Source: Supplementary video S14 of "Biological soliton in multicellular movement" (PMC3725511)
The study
The authors study mass cell movement in starved Dictyostelium discoideum, using mutants (mainly KI-5) that lack chemotaxis and do not aggregate as wild-type cells do. They film cells at low and high magnification and test the roles of cAMP signalling and cell-cell contact.

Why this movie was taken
To watch individual cells once they are no longer packed in a large group. Cells from multicellular groups of starved cells were moderately dispersed and placed under an agar overlay. The strain is not named in the caption; from the text it is taken to be KI-5. It is a single grey-scale transmitted-light view (it looks like phase contrast) with no fluorescent marker, no added treatment mentioned, and no printed clock or scale bar. The recording covers 1 h in 360 frames, so about 10 s per frame. The scale is not stated.

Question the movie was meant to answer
How do cells dispersed from a multicellular group move, and how do they behave when they meet or separate from other cells?

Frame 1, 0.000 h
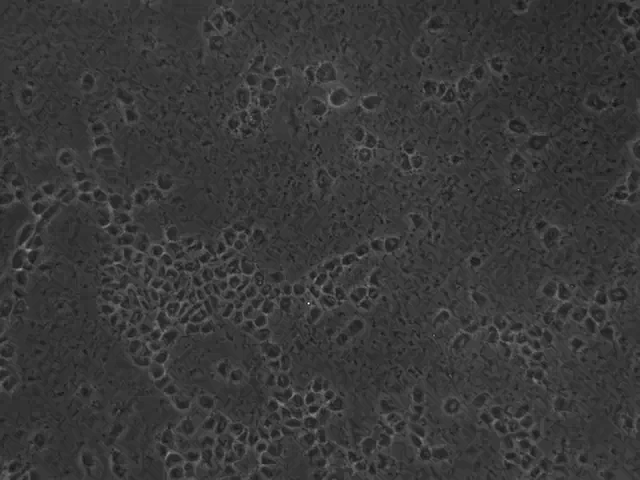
These are starved Dictyostelium amoebae, probably the chemotaxis-deficient mutant KI-5, dispersed from a multicellular group and flattened under agar into roughly a single layer. Each cell crawls by pushing out an actin-rich front while myosin II contracts its rear. In wild-type cells, starvation normally sets off relayed cAMP waves; cells chemotax toward the source, line up head to tail in streams and adhere through developmentally induced surface proteins. With that chemotactic guidance missing, the experiment asks what contact alone can organise: whether a cell moves differently when it meets a neighbour, follows it or loses it.

Dispersal has left the cells at several levels of contact. The largest group is a nearly closed sheet, where cells press into polygonal or elongated shapes with narrow borders. Chains one or two cells wide extend from it or bridge to other groups, and elsewhere cells sit in small clusters, pairs or alone, many of the loners looking rounder or more spread than those in the sheet. The chains show that adhesion survives or has re-formed, and they could be cells following one another. They could equally be remnants stretched out during dispersal, and a single frame cannot reveal direction, speed or which end of a cell leads.

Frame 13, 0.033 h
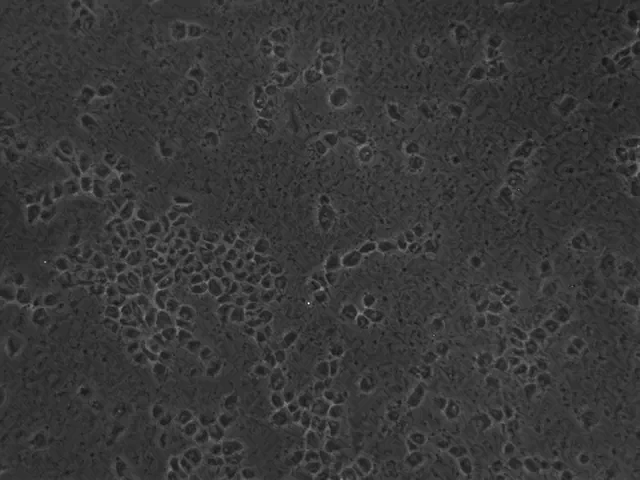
The chains are now behaving as moving files of cells, which makes the earlier alternative of passive, stretched remnants less likely for at least two of them. The curved file beside the sheet keeps its arch while its free end travels along the curve, as if rear cells were retracing the path of those ahead. On the opposite side, a file loses its bridge to the sheet within the first minute, then advances by two to three cell lengths with its cells still in a row. Its leading cell probably pulls forward by actin protrusion while each follower polarises toward the tail it touches; elastic recoil of the chain would not explain the continued outward advance.

Contacts also turn over within two minutes. The sheet draws in one arm, gains a short projection and opens gaps inside, so its adhesions permit neighbour exchange. Solitary cells differ among themselves: several broad, rounded ones barely move, while at least two others crawl more than a cell length without touching anyone. Contact is therefore not needed for crawling as such, though it may keep cells on a common heading.

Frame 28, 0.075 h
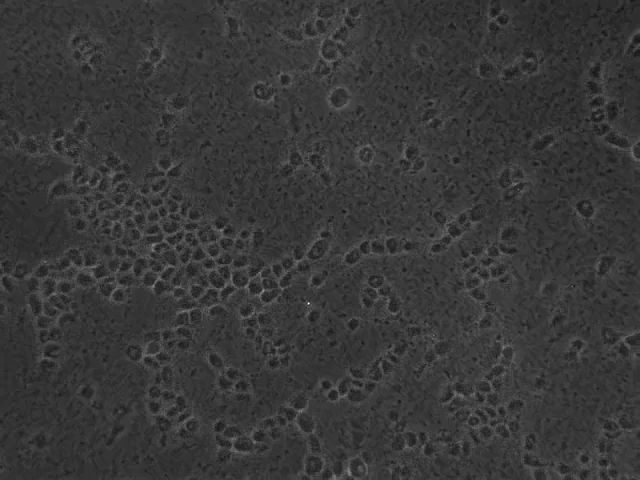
The cells keep remodelling their groups through two opposing actions, adhesion that joins neighbours on contact and crawling that pulls them apart. The arched file travels outward steadily, its front gaining roughly three cell lengths in 2.5 minutes. It pays for this in contacts: the row is now loosened partway along, and at least one rear cell lost the file early on, staying almost in place and becoming more compact. That is the clearest support so far for contact sustaining travel, though an injured or weakly polarised cell might also drop out.

The sheet is less like a tissue than a crowd of migrating cells. Its bridge to the group below snaps, and that group draws out into a long file that then partly divides. Meanwhile another group merges with the sheet's flank, and a new arm reaches a nearly stationary neighbour. Fronts probably adhere to tails while actomyosin keeps each cell moving; later work on KI mutants tied such contact following to the adhesion protein TgrB1.

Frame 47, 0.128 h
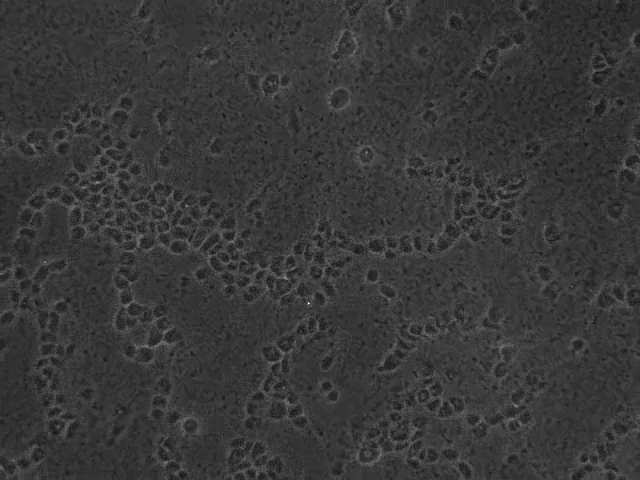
The cells are now rebuilding connections almost as fast as crawling breaks them. The sheet's tip meets the file ahead of it, which has also closed up with cells in front, giving a continuous bridge one cell wide to a neighbouring group by about 1.5 minutes. The group below the sheet loses contact within a minute, reorganises into a file and rejoins the sheet elsewhere by the end, while cells at its far end are cut off. Adhesion is therefore reversible, probably strongest when a front meets another cell's rear, though polarity cannot be resolved here.

The sheet lengthens and its lower margin withdraws as cells shift neighbours. Rounded loners stay put throughout, so drift is not carrying the groups.

One file travels away and leaves two rear cells behind, nearly motionless yet still touching. This refines the earlier idea: contact alone is not sufficient for travel. Followers may need a moving, polarised partner, unless these two are simply unhealthy or paused.

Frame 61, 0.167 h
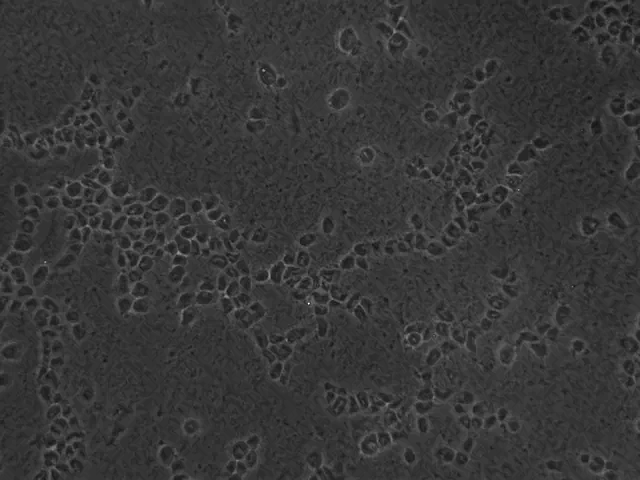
The groups keep trading cells through brief contacts, and followers need not stay with one leader. The arched file snaps free of the sheet about a minute in and keeps travelling. Cells extending from the sheet's stub, probably with one or two arriving from alongside, then restore the row by the end. That fits repeated following better than one permanent chain, though individual identities are uncertain.

Below the sheet, one file splits: its upper cells gather into a shorter, thicker arm, while its far cluster crosses open ground and joins the sheet's flank. A second file connects to the sheet, then divides, its upper part drawing in and its lower cells separating. Such splits probably occur where neighbours' traction pulls in opposite directions and overcomes adhesion.

The sheet's upper lobe narrows to a one-cell neck. At the far group, an extending arm and an approaching file meet and remain joined, so contact does not always repel. The long one-cell bridge persists, showing some contacts last minutes, while rounded loners still barely move.

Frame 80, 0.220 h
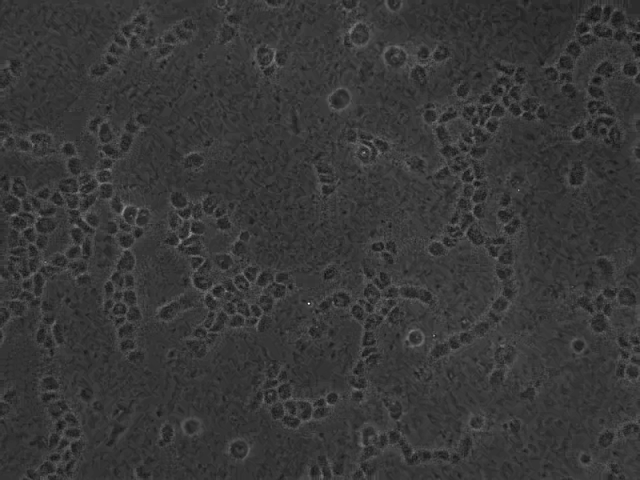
The migrating cells are now pulling the sheet apart from within, because reversible adhesion cannot hold neighbours heading different ways. Small gaps inside it enlarge over the first two minutes, then their thin cellular rims part, leaving a crowded group, a narrow column and a perforated cluster. Opposed traction is the likely cause, though traction is not measured here.

From the upper lobe, a file of about seven cells breaks away and keeps travelling in a row, so a group fragment can move without its parent. The long bridge, which I had called persistent, detaches from the central cluster within half a minute, and its cells move into the far group. A different file, which has drawn together from loose cells below, extends to that same group, touches it by about 1.5 minutes and then trails from it as a long, one-cell-wide arc. Files can therefore assemble from scattered cells as well as peel off sheets.

A short file reaches a rounded loner and gathers around it, yet the loner stays put. This strengthens the view that contact alone does not mobilise a cell; the loner may lack polarity or be unhealthy.

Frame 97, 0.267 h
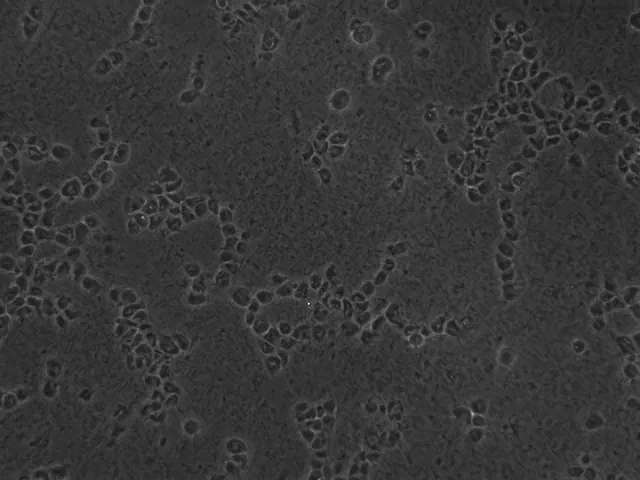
The groups are exchanging cells through a connect-and-release cycle, in which brief fusions hand cells from one group to another. The narrow column re-links to the crowded group at one end while its other end arcs into the perforated cluster, forming a continuous bridge by about a minute. The cluster side lets go at about 1.7 minutes and the column shortens into a compact group. On the other side it stays tethered to the crowded group by a row one cell wide, which shows only a narrow gap at the end. A bright-rimmed pair stretches its link to the crowded group, detaches and joins the cluster's upper lobe. Opposed pulling on weak adhesions probably drives these breaks.

Elsewhere, a remnant of the cluster merges with its neighbour and encircles a cell-free gap. The long arc's tail retraces its curve and straightens as it advances toward the far group, consistent with followers tracking the cells ahead.

The rounded cell I said stayed put has left its spot, moving about two cell lengths with its visitors, so contact may mobilise some loners after a delay. Another loner stays in place even as a file reaches it and extends past.

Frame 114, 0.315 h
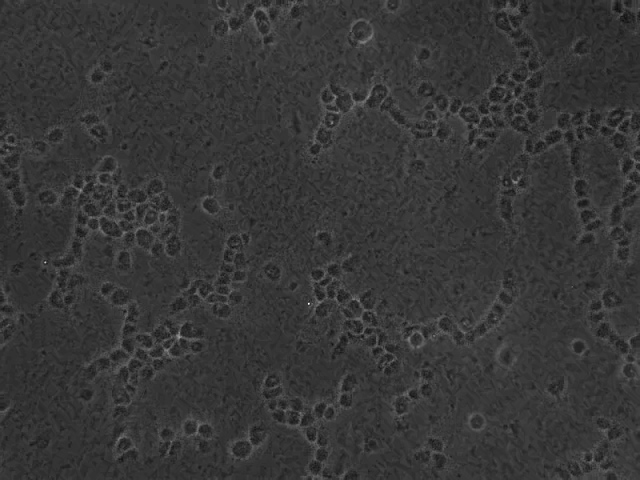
The migrating cells reassemble a sheet while dismantling others, so crowding is a passing state of the same mobile population. At one side of the field, an arm from the crowded group reaches the perforated cluster's upper lobe, and from about 1.5 to 2.5 minutes their cells pack into a new polygonal sheet. The one-cell row tethering the crowded group to the compact group holds for a little over two minutes, then breaks near the new sheet, leaving the compact group with a trailing file. The cells encircling the gap part within a minute and are carried off in two directions, again probably by opposed traction.

The far group takes in its long trailing file, whose free end withdraws toward it, while a new file lengthens outward. Follower flow therefore works both ways.

Two spread loners end up in a continuous chain with that group. One is touched by a file but keeps its place; the other crawls a cell length or more toward it before touching any neighbour. Being alone therefore does not mean being immobile, and being contacted does not mean being mobilised; yet another loner stays put as cells file past.

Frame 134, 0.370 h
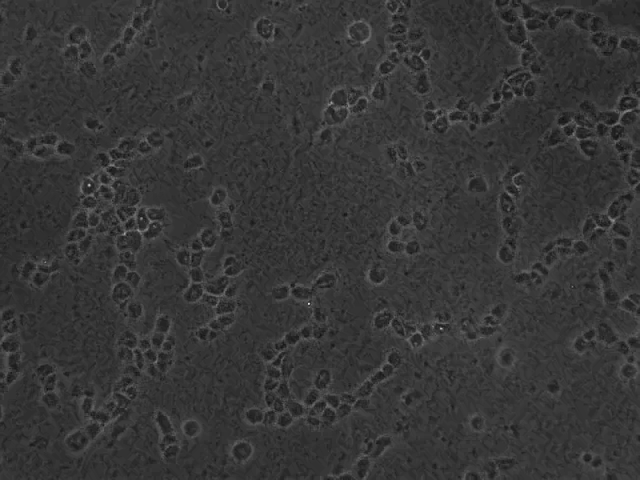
The cells now unravel the sheet they had only just assembled, because those leaving its margins keep hold of the neighbours behind them. Its lower projections lengthen, a small pair joins its flank at about 1.7 minutes and is separate again half a minute later, and by the end the packed core has thinned into several narrow arms.

Just below, two groups meet side by side within the first minute. A gap then opens between them, cells briefly ring it, and the ring parts into two groups. This repeats the earlier sequence of joining, opening and splitting, as expected if fused groups keep their separate headings. In the centre, another two groups nearly enclose a much larger cell-free area before reopening. Head-to-tail following might close such loops, but circulation cannot be established here.

The curved file that had grown outward past the lower bright-rimmed loner breaks partway. Its outer portion straightens and travels several cell lengths as an independent row, so a file does not need its parent group, while the loner stays where it was. Several other rounded loners remain fixed too.

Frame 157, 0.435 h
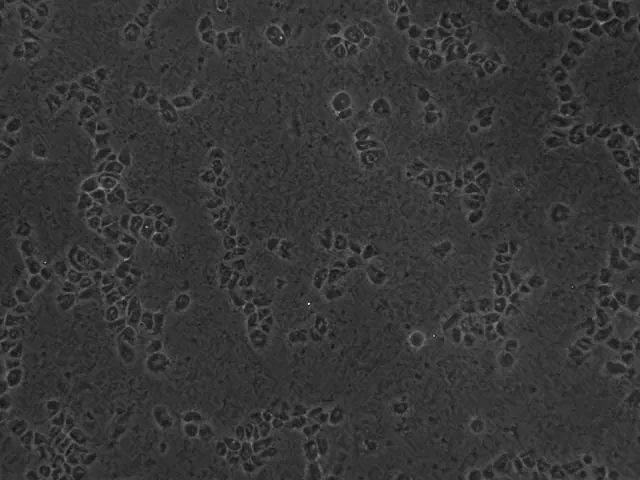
The travelling cells slide past immobile neighbours and leave them bare, so a rounded cell behind a departing file has not necessarily just stopped. A free file of several cells advances for about two and a half minutes and joins the group ahead. A small compact body, probably an immobile cell, is uncovered at its tail, but it already lay there before the file arrived and kept its place as the file squeezed by. Two bright-rimmed loners uncovered by other groups were likewise in place beforehand. One of them is first surrounded like a rosette and still does not move.

Losing a group does not stop every cell. Below the side group, a spread cell separates early and crawls about four cell lengths over three minutes without touching another. Immobility therefore probably belongs to particular cells, perhaps poorly polarised or unhealthy, and is not simply a consequence of lost contact.

Other files keep exchanging cells. One descends into a small cluster, leaving two cells behind, and the merged cells pack together. Midway, a bridge links the large sheet to the central column, then breaks within about a minute; the column also separates from the group below.

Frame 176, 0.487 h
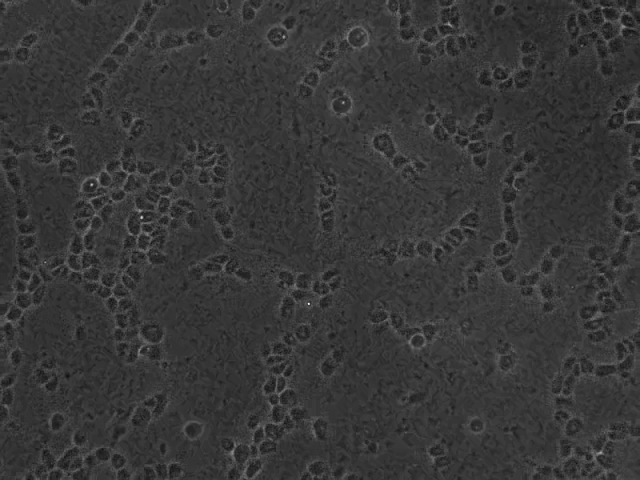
The amoebae now show again that contact is not strictly required for polarity. The spread loner beside the side group narrows and elongates over about 1.6 minutes without visibly touching another cell, then crawls on to that group's edge, about three cell lengths in all. A second cell peels off one of the group's arms and keeps edging away alone, elongated and sometimes teardrop-shaped. Single cells can thus generate a front and rear for several minutes; contact may mainly align headings and keep them aligned.

Nearby, a branched group draws out into a file one cell wide. A compact cluster stretches into a column, then parts between about 2.2 and 2.6 minutes; its lower cells join an approaching file, while the upper ones regroup. Opposed crawling probably drives that split. The central column likewise divides, its upper cells linking with the large sheet and its lower end joining the group below. A bright-rimmed loner still stays fixed while a file contacts it.

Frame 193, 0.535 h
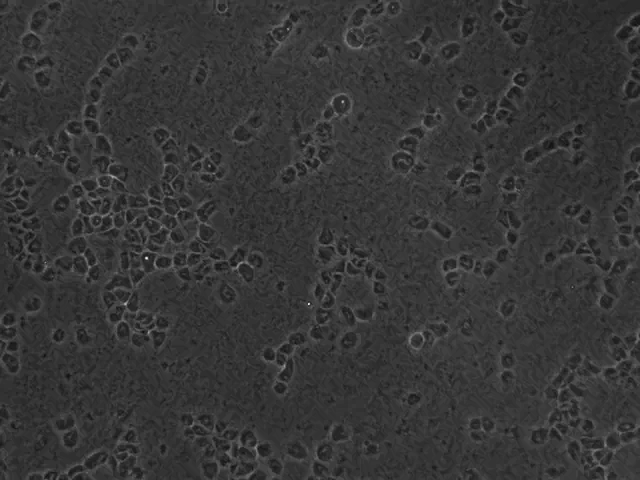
The sheet now closes an internal gap rather than tearing along it, so gaps do not commit a group to splitting. Its two limbs, nearly separate at the top after about a minute, converge and pack into polygonal contact by the end. A long file plugs into its upper margin at about 1.5 minutes, and the file's free rear end then travels down the same path. That inflow probably helps refill the sheet. Two cells with bright inclusions apparently shift at different times, suggesting that cells rearrange inside the sheet rather than being carried as a block.

In the centre, a file divides, and opposed crawling is the likely cause. One part meets the column while cells from a second file join just below, and together they nearly encircle a cell-free area. Rings can therefore form when files meet, not only when gaps open. The other part links to the side column. Meanwhile the central column snaps from the group below between about 1 and 1.5 minutes.

One bright-rimmed loner remains fixed as its file leaves. Another, near the upper edge, seems to be absorbed into an elongated group, so responses to contact still differ.

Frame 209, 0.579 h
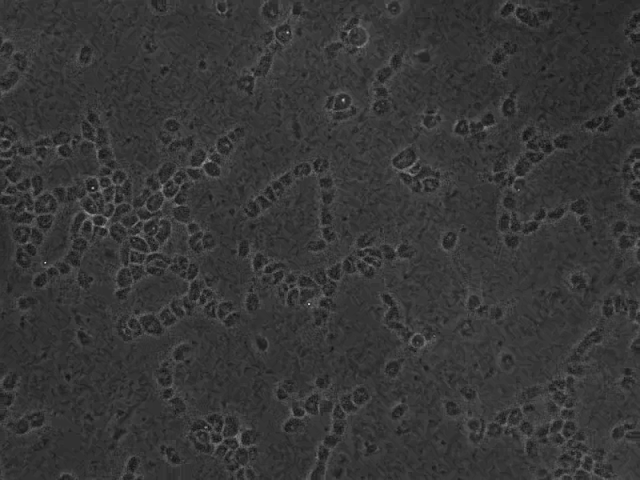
The cells now show how a ring can re-route a group: contact forms on one side just before it fails on the other. The arm below the sheet curves toward the sheet's flank and encloses a cell-free area by about 1.3 minutes. Within another half minute its original root parts, leaving much of the arm as a curved row attached through the new contact while a few cells separate. Reversible adhesion under opposed traction probably permits this swap.

In the centre, the ring completes, collapses, then sends out files. One meets the file trailing from a bright-rimmed loner, and the joined cells leave as a bent row. The loner stays, keeping a few companions. Another file reaches the lower bright-rimmed loner by about 1.8 minutes, then loses its parent; that loner stays fixed too.

One bright spot I treated as a cell inclusion holds still for over a minute as neighbours rearrange, so it may be debris, weakening that evidence for rearrangement inside the sheet.

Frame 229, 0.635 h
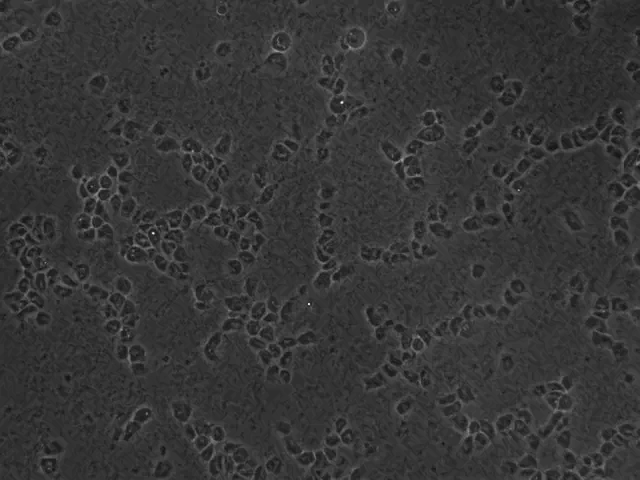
The cells now turn the sheet back into a network and then into separate clusters, as files stream out between neighbours that do not move. Gaps open within the first minute, and by about 2.5 minutes much of the sheet is one-cell-wide strands around open spaces. These strands then part and shorten into compact groups, probably through opposed traction followed by renewed adhesion.

Two rounded cells with bright inclusions stay almost fixed while their neighbours leave and are replaced, so crawling cells flow past immobile ones even inside a sheet. A spot I suggested might be debris therefore probably marks a stationary cell.

In the centre, the bent row gives its clearest sign of following: rear cells climb one limb, round the corner and descend the other. Its front meets cells from the sheet's arm and briefly forms a nearly closed ring, which reopens as the tail advances. Elsewhere, a file joins through the lower bright-rimmed loner, which still stays put, so an immobile cell can be a waypoint for travelling cells.

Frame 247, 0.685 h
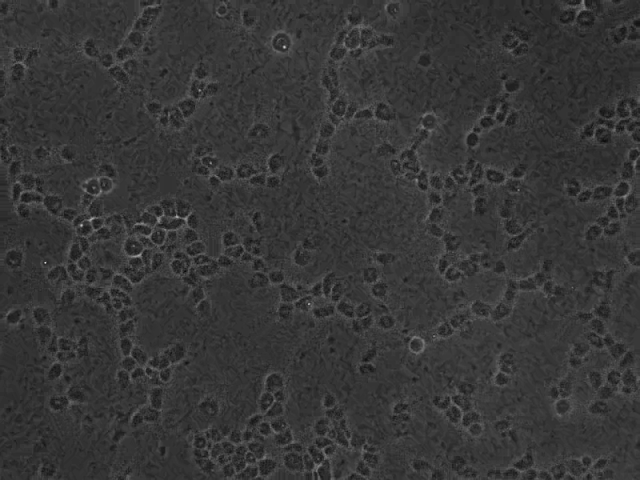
The cells now regroup into a sheet, because crawling files keep bringing in new neighbours while adhesion lets gaps close. A cluster rings a small opening at about 0.5 min, fills it by 1.5 min and packs into polygonal contact. Cells from the neighbouring group bridge to it by about 2.5 min. A long file briefly spans from this area to the lower group, then breaks, leaving its upper portion attached to the re-forming sheet. The central group also divides, and its lower file joins the lower group, probably after opposed traction.

In the centre, a file separates from the bend, links to the upper bright-rimmed loner, and advances until its tail has covered about six cell lengths, consistent with following. Neither that loner nor the lower one moves; the lower is left bare as its file departs.

A rounded pair stays fixed when abandoned and brightens at its rim, suggesting thickening. One bright spot now lies on bare substrate, so spots alone do not identify stationary cells.

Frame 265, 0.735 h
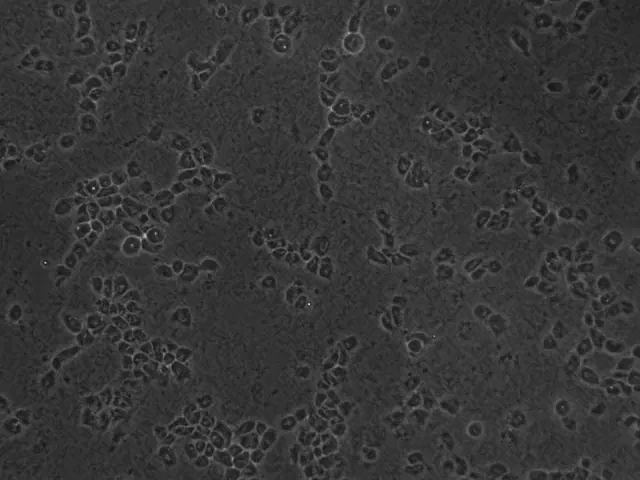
The cells keep cycling through joining and splitting, and rounding now looks partly reversible when neighbours return. The abandoned pair is taken into the re-forming sheet within about a minute and loses its bright rims. The upper bright-rimmed loner does likewise when a group gathers over it at about 1.5 min; both sites hold their place. Conversely, a rounded cell near the upper edge and another at the sheet's margin brighten as neighbours leave. Contact may promote flattening, although phase halos also weaken where cells touch. The lower loner stays fixed as a cell curves around it.

Crawling cells divide the sheet into two packed groups by about 2 min, probably through opposed traction. Beside the centre, a short row separates from a cluster, reaches the side group by 2 min and packs into it, while the cells left behind thin into a file and scatter into small groups. Even so, a fixed rounded cell again acts as a waypoint: a file from above links through it to the column below, which lengthens outward.

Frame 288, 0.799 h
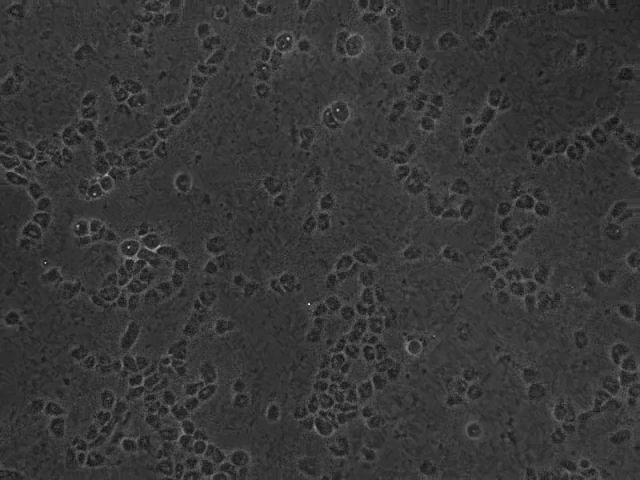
The migrating cells redistribute between groups by streaming through short-lived bridges, and immobile cells repeatedly gain and lose company. Below the re-formed sheet, a column reaches a cluster around a fixed rounded cell at about 2.5 min and thins to roughly one cell wide. It then breaks by 3.8 min, leaving an enlarged cluster and one elongated cell in the gap. Most of the column's upper cells probably followed one another into the cluster before opposed traction cut the link.

In the centre, the file below the upper bright-rimmed loner detaches, joins the nearby group by 2 min and continues into the lower group, which packs into a larger sheet. The loner stays behind with one close companion. The lower loner, briefly touched by that crowd, is bare again and has not moved.

A rounded pair regains bright rims within about 1.4 min of its neighbours leaving, repeating the contact-linked change, though whether the cells thicken or only regain their phase halo remains unclear. Above it, cells draw out into a long, one-cell-wide arc.

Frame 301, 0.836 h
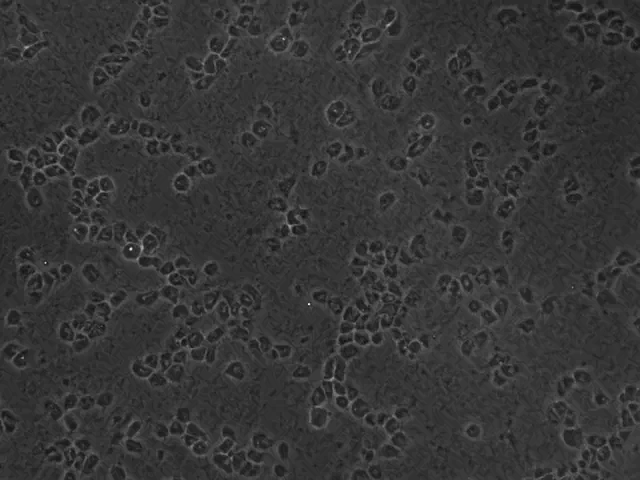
The cells turn a packed cluster into a relay between groups, streaming out past a fixed member. The cluster beside the bright-inclusion cell closes its opening by about 0.4 min. From about 1.2 min it unravels both ways: one file moves off and gathers into a compact group, while other cells meet a file advancing from the group below. The fixed cell ends up linking that network to a chain from above, again a waypoint rather than a leader. Opposed traction probably spread the cluster, while new contacts kept parts connected.

The long arc breaks within about 0.7 min, and another file later extends from the same group to a rounded loner.

In the centre, the sheet thins to a narrow neck as its lower end sends out a row. Cells gather at the lower loner, whose bright rim fades; the topmost loner's also fades as neighbours join, while an untouched one keeps its ring. This fits contact-linked flattening, though focus and halo changes could contribute.

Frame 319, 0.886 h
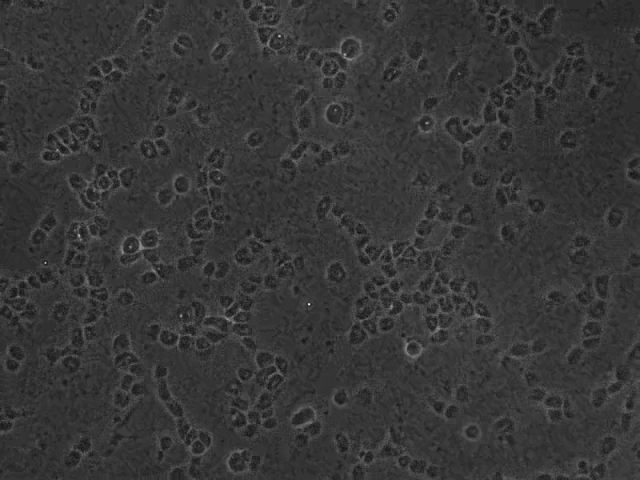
The crawling cells drain away from fixed members again, showing that a waypoint holds a network only while travellers keep passing. The fixed rounded cell's chain thins, closes up again at about 2 min, then breaks on both sides by 2.5 min, leaving a bright-rimmed pair with a few smaller cells. The chain's cells above regroup with a column leading downward, probably because followers kept new partners. This cell's bright inclusion vanishes partway, perhaps by leaving focus, so the spot is not a dependable identity mark.

Nearby, the arc loses its root within half a minute, bunches, then turns and travels down as a column to meet the lower network, so a file can redirect after losing its parent.

In the centre, the sheet absorbs cells from its flank and draws its lower column inward, repacking into a broader group. The lower loner regains its bright rim as neighbours leave, and stays put. Two topmost loners brighten as covering cells move aside, and they are bright even while a short file touches both. Contact alone therefore does not dim the rim; neighbours lying over or closely around a loner may hide its phase halo, or flatten it.

